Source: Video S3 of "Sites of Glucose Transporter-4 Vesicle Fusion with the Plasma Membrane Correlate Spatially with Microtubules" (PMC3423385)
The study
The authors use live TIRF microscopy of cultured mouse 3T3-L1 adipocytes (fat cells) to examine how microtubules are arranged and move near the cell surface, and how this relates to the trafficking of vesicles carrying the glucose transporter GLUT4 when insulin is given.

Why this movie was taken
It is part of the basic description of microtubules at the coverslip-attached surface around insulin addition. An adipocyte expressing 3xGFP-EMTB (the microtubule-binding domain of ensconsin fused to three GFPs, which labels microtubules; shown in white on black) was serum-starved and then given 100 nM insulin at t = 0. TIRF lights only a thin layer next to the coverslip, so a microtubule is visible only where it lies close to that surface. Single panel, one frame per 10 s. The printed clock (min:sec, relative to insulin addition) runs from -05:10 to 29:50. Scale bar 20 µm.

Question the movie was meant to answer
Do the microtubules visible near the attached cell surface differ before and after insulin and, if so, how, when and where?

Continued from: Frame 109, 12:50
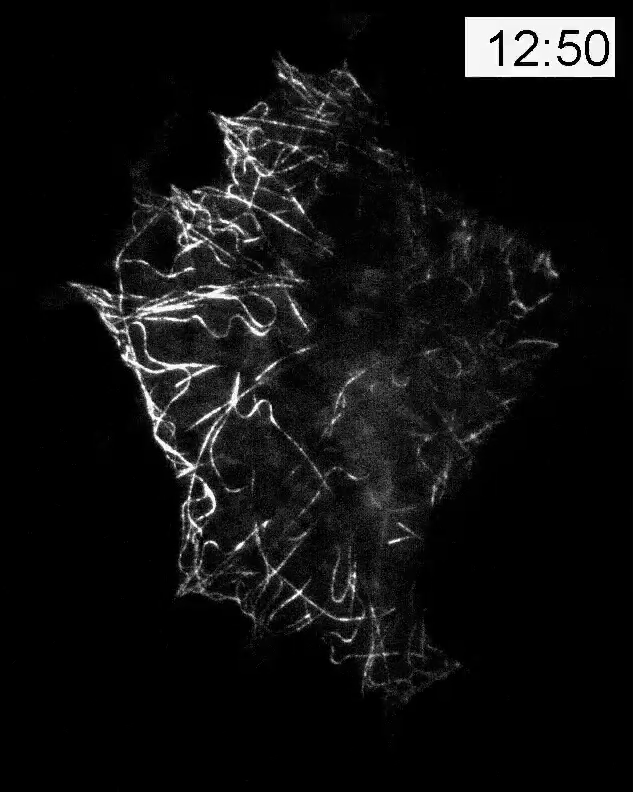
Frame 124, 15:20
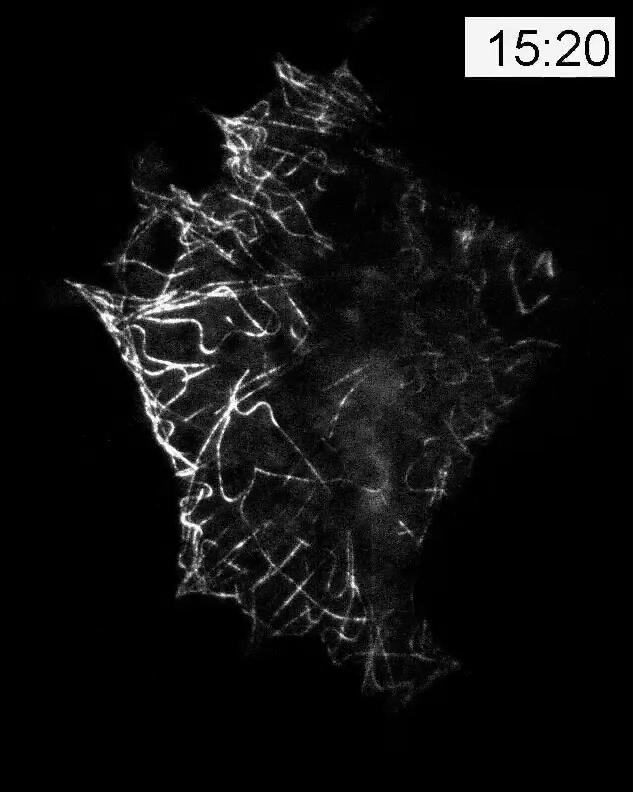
Around fifteen minutes into insulin, the adipocyte is folding some basal microtubules into shapes that then hold, so compression is not always released quickly. Below the straight group, the wavy filament's ripples begin to merge into a trough by 13:40. The trough becomes shallower and wavier around 14:00, deepens again by 14:20 and then changes little through 15:20. Motors probably pushed slack into the filament until attachments or neighbouring microtubules held the bend; the frames cannot show which. The hump on the S-shaped filament also persists, growing rounder while the far arm stays extended.

Below the crossing, a curved filament that hooks toward the lower corner stays visible as a long U. Along the edge near that corner, a broad bow collapses into tight coils between 14:30 and 15:20. In the middle, a short curved segment hooks around by 14:10, and a track running toward it appears by 14:50, through growth or settling. The diagonal past the crossing point breaks into fainter pieces. The opposite side stays near its baseline, while the lower corner carries about half again as much visible filament as before insulin. The whole-cell gain therefore persists, but unevenly, and its cause cannot be assigned from this cell alone.

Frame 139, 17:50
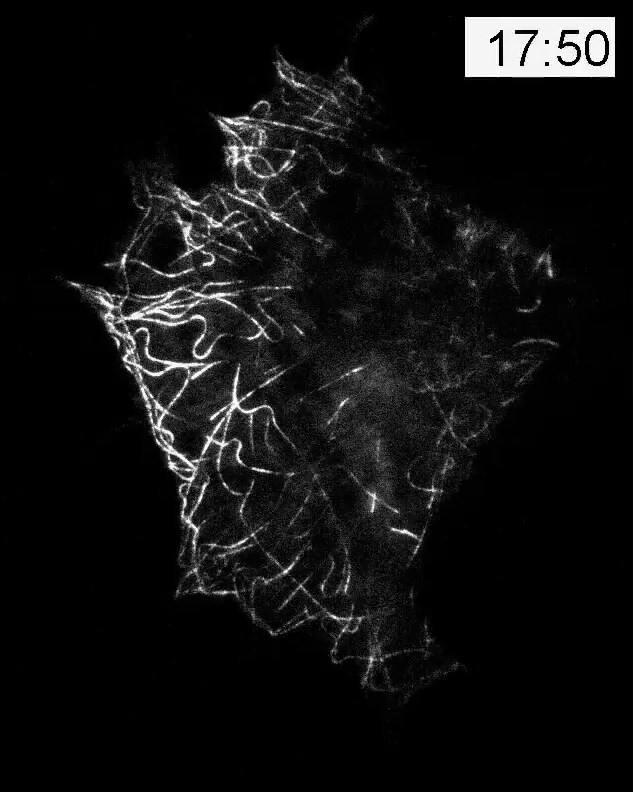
Between 15 and 18 minutes into insulin, this adipocyte tightens bends that had seemed to be holding. Below the straight group, the wavy filament keeps its deep trough until about 16:20. By 16:40 to 17:00 the trough has curled under, and by 17:30 it is a narrow, tightly folded hook, while the rise beside the long edge becomes a rounded knob. My 15:20 reading of a held shape thus described only a pause. More length was probably pushed in by motors or added by growth while the ends stayed constrained.

Below the crossing point, a gently curved filament visible by 16:30 kinks by 17:00 and carries a sharp wave by 17:30, with a straighter tail beyond; this suggests local force. Nearby, the S-shaped filament keeps its hump, while its far arm dims to a dotted line by 17:50. Because traces remain along the route, the arm has more probably lifted partly off the membrane than depolymerized.

The coils by the lower corner loosen as the narrow lobe gains a rounded loop, and the opposite side stays sparse. Folding and release continue, and the edge, lobe and lower corner keep the extra filaments gained since insulin, though this cell alone cannot show that insulin caused the gain.

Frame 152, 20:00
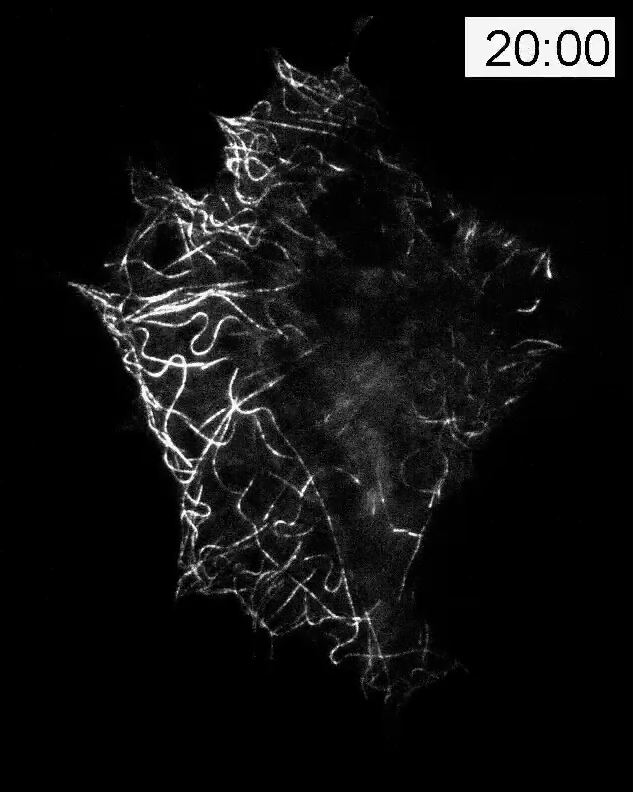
Between about 18 and 20 minutes into insulin, this adipocyte combines slow growth from one filament's end with folding of others. On the opposite margin, a filament beside the membrane advances toward the tapered end at roughly 1.5 µm per minute; bright spots along it stay put, so its tip is probably growing rather than the whole filament sliding. The S-shaped filament's far arm returns differently. Faint at 18:00 along a route almost to the tapered end, it brightens over much of that route together by about 18:50, as expected if it, or a neighbour, settles onto the membrane. Its hump flattens meanwhile, as if slack were being drawn out.

The sharp wave below the crossing point is gone by 18:10, replaced by a smooth curve. Near the long edge, a branch bends from 18:10 and by 20:00 arches into a rounded loop, probably pushed by motors or lengthened by growth. The folded hook above keeps its inner tail through 19:40; the tail buckles into a second trough at 19:50 and is lost from view by 20:00, yet the hook stays bent, which suggests attachments along its length.

Wavy filaments crowd the lower corner, where visible length is about 70% above baseline, while the opposite side as a whole stays sparse.

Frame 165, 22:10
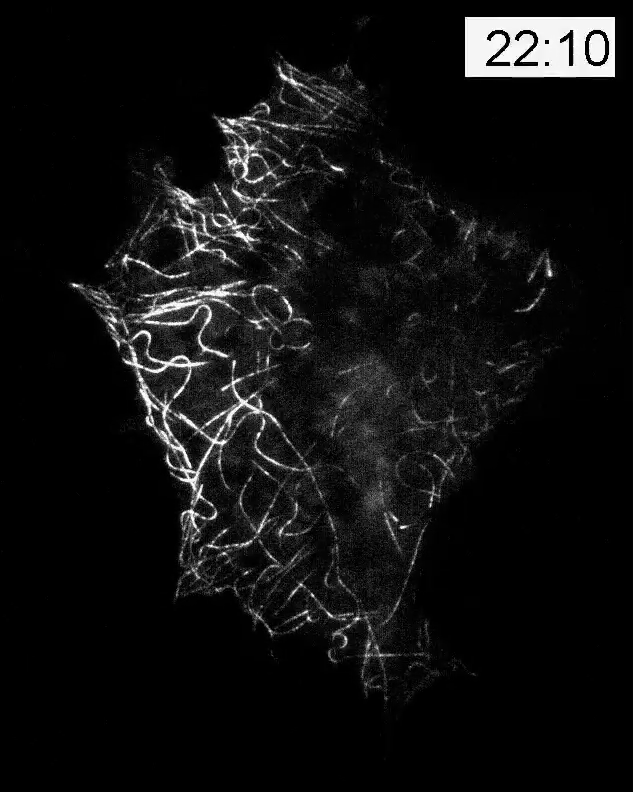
Between 20 and 22 minutes into insulin, this adipocyte unfolds one constrained microtubule while others lengthen or curl nearby. From the inner end of the straight group, a filament extends into a descending arch by 20:40, curls at its tip by 21:10, and gives way to rounded loops by 22:10. Growth or motor-driven feeding against resistance could do this, though neighbouring filaments may contribute to the loops.

The folded hook below tightens to a teardrop by 21:00 and stays closed through 21:40. By 21:50 it has opened, and it is a hump with a zigzag tail at 22:10. Its stored bend was therefore released within about 10 s, probably when an attachment slipped.

At the crossing point, the S-shaped filament's upper spur lengthens by 21:30 as its hump flattens, the reverse of the earlier change. That favours sliding through the crossing over breakage. By 22:10 the tight convergence has opened into separate, crossing filaments.

The marginal filament on the opposite side keeps growing, at nearly 2 µm per minute, and reaches the tapered end by 22:10. Other segments there stay short and faint, at about baseline. Visible microtubule length over the cell is now roughly 30 to 50% above the starved level, mostly along the long edge, lobe, lower corner and tapered end.

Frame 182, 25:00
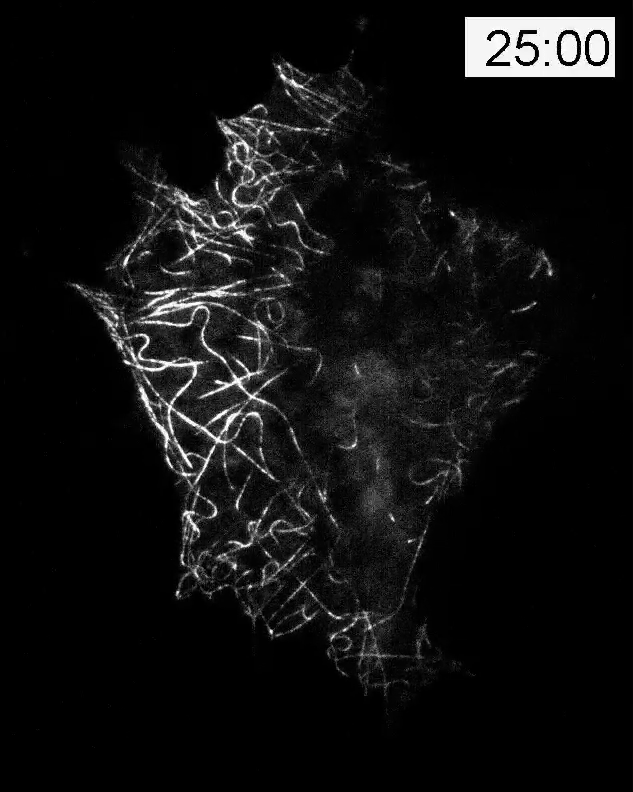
Between 22 and 25 minutes into insulin, this adipocyte lengthens one folded microtubule into the middle while it tightens loops nearby. The filament with the zigzag tail keeps its hump below the straight group, but its tail straightens and advances to the crossing diagonals by 23:30, then lines up with the long track beyond by 24:00. Because the hump is not consumed, growth at the inner end, or sliding that feeds in more length, fits better than simple unfolding.

The rounded loops at the inner end of the straight group shrink to one small ring by 23:10. The ring persists, dimmer at 25:00, as an arch descends beside it. The long track itself is cut to a short curved arm at 23:10 and visible again along much of its path 20 s later. That is fast for regrowth, so this loss, like the earlier ones there, probably involved lifting and resettling.

The marginal filament on the opposite side remains, but that side otherwise carries no more than at baseline. The narrow lobe stays looped, and the lower corner and long edge hold the extra filaments they have gained. Visible microtubule length over the cell stays about 30 to 50% above the starved level without rising further, as if the gain has reached a plateau.

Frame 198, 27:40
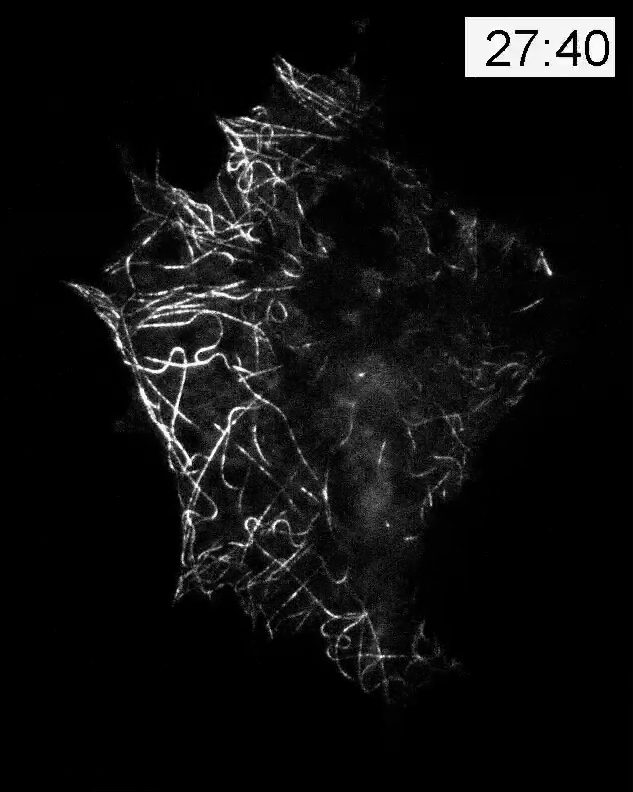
Between 25 and 28 minutes into insulin, this adipocyte pushes bends along a constrained microtubule while another is lost from its end. Below the straight group, the filament's hump squares off by 26:20. The bend then moves into its descending stretch, which forms a hook by 26:50 and a broad C-shaped curve with a rippled tail by 27:10, while its upper stretch stays straight. The neighbouring filament it meets, straight at 26:50, gains a small hump by 27:10 that becomes a rounded loop at 27:40. Motors probably feed length into both against local attachments.

On the opposite margin, the filament that grew toward the tapered end is still long at 26:30, loses about 6 µm from that end in the next 20 s, and is nearly gone by 27:10. Slow growth at one to two micrometres per minute followed by loss some ten times faster is what dynamic instability predicts, and fits depolymerization better than lifting.

The small ring persists throughout. The S-shaped filament's hump disappears by 26:50 and the crossing thins by 27:40. Despite these local losses, the edge, lobe and lower corner keep their extra filaments, and the whole-cell gain over the starved state is largely maintained.

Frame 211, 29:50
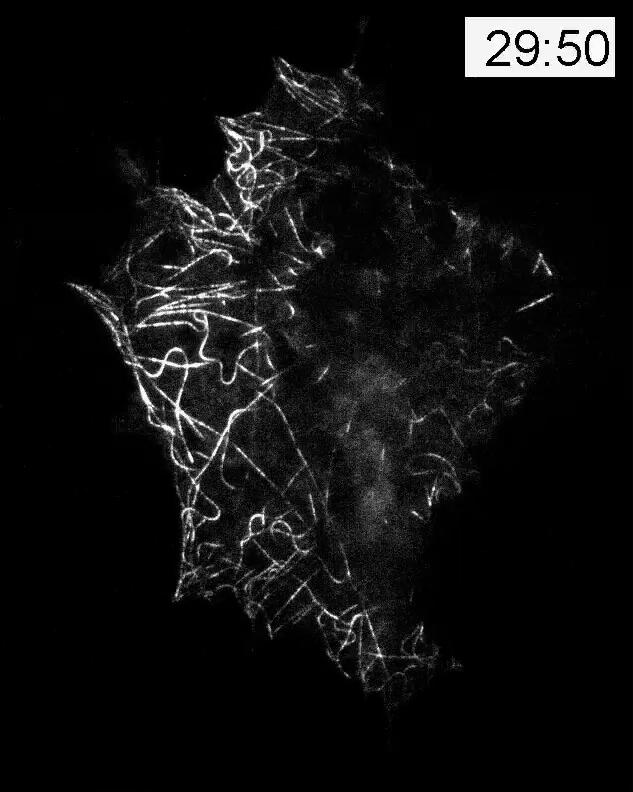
Near 30 minutes into insulin, this adipocyte still folds microtubules near the long edge and keeps more of them at the membrane than before insulin. Below the straight group, the filament's C-shaped curve straightens by 28:50 while its rippled tail drops into a deep U-shaped trough that persists to 29:50; a small hook appears at its upper end by 29:40. Bending thus passes along the filament, probably as motors push slack toward local attachments. Its neighbour's loop grows tall by 28:50, then flattens by 29:10 into a wave with a trough toward the long edge, which suggests redistributed rather than lost length.

The crossing that thinned at 27:40 is distinct again by 28:00, so that loss was brief. The long filament on the opposite margin does not return, and mostly short, curved pieces remain there.

Overall, the cell keeps its baseline layout but fills it: visible microtubule length is roughly 25 to 45% above the starved level, with the largest rises at the lower corner and tapered end, clear ones along the edge and lobe, and none on the opposite side. Filaments are more curved than before in the lower corner and lobe, but little more so along the long edge. Without an untreated control, insulin cannot be named as the cause.

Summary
In this adipocyte, microtubules run just above the attached membrane as possible tracks for GLUT4 vesicles. EMTB reports them only where they lie close to the surface, so growth, shrinkage, sliding and lifting all change the picture. Before insulin (-05:10 to 00:00), the cell turned over individual filaments while keeping a dense array along one long edge and few elsewhere; total visible length stayed flat. Focus was lost from 00:10; by 01:00 the same layout and about the same length were visible, so the network had not disassembled. From about 02:10, filaments curved, hooked and looped in several regions, and visible length began to rise. It climbed for some 20 minutes, then levelled off. Between 05:00 and 29:50, bends repeatedly formed, held and released near the long edge, probably under motor forces or growth against restraints. The long-edge array persisted throughout, while the opposite side ended near its sparse baseline.

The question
Yes, they differ. More microtubule length is visible near the membrane after insulin, by about 10 to 20% at 02:40, 15 to 30% at 06:10 and 30 to 50% at 20 to 25 minutes, with a slight decline by 29:50. The size depends on how faint a filament is counted. The rise is regional: strongest at the lower corner and tapered end, clear along the long edge and narrow lobe, brief on the opposite side. Filaments are also more curved in the lobe and lower corner. Frames from 00:10 to 00:40 are unreadable, but length is still near baseline at 01:00 to 02:00, and filaments are about equally sharp before and after, so refocusing does not explain the gain. Bleaching would work against it. A second adipocyte from the same study, labelled with mCherry-tubulin (Video S2), also gains roughly half again as much visible length over 23 minutes of insulin, so the effect is not peculiar to EMTB. No vehicle-treated cell is shown, so the attribution to insulin is likely, not proven. GLUT4 is not shown here; in 3T3-L1 adipocytes its surface gain has a half-time of about 5 to 12 minutes (PMC7060922), a comparable time scale.

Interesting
First, bends near the long edge travel, tighten and release, some gradually (16:30 to 17:30) and one within 10 s (21:40 to 21:50). Motors may push filaments between local anchors. In another adipocyte from the study, loops and bends continue in low-dose nocodazole while many microtubules disappear (Video S9), which suggests that net polymerization is not needed. A loop also forms in Video S4, whose legend names no insulin, so looping itself may not be a response. Speckle labelling would separate sliding from growth; kinesin or dynein inhibition would test the motors.

Second, one filament on the opposite margin shows end dynamics cleanly. Its tip advances 1.5 to 2 µm per minute from about 17:00 to 22:30, then it loses about 6 µm in 20 s at 26:30 to 26:50. By contrast, the S-shaped filament's far arm returns too quickly, or along its whole route at once (09:30, 11:20, 18:50), so lifting and resettling probably explain much of its apparent loss. EB3 comets with alternating TIRF and widefield imaging would decide how much of the cell-wide gain is growth and how much is settling.

Third, the cell keeps one microtubule-rich side, and most of the gain falls outside the sparse side. Adhesions or cortical capture proteins such as CLASPs may hold filaments there, though uneven contact with the coverslip could contribute. The asymmetry is clear; its cause is a guess. Co-imaging paxillin, CLASP and a membrane marker, then depleting CLASP, would test it.

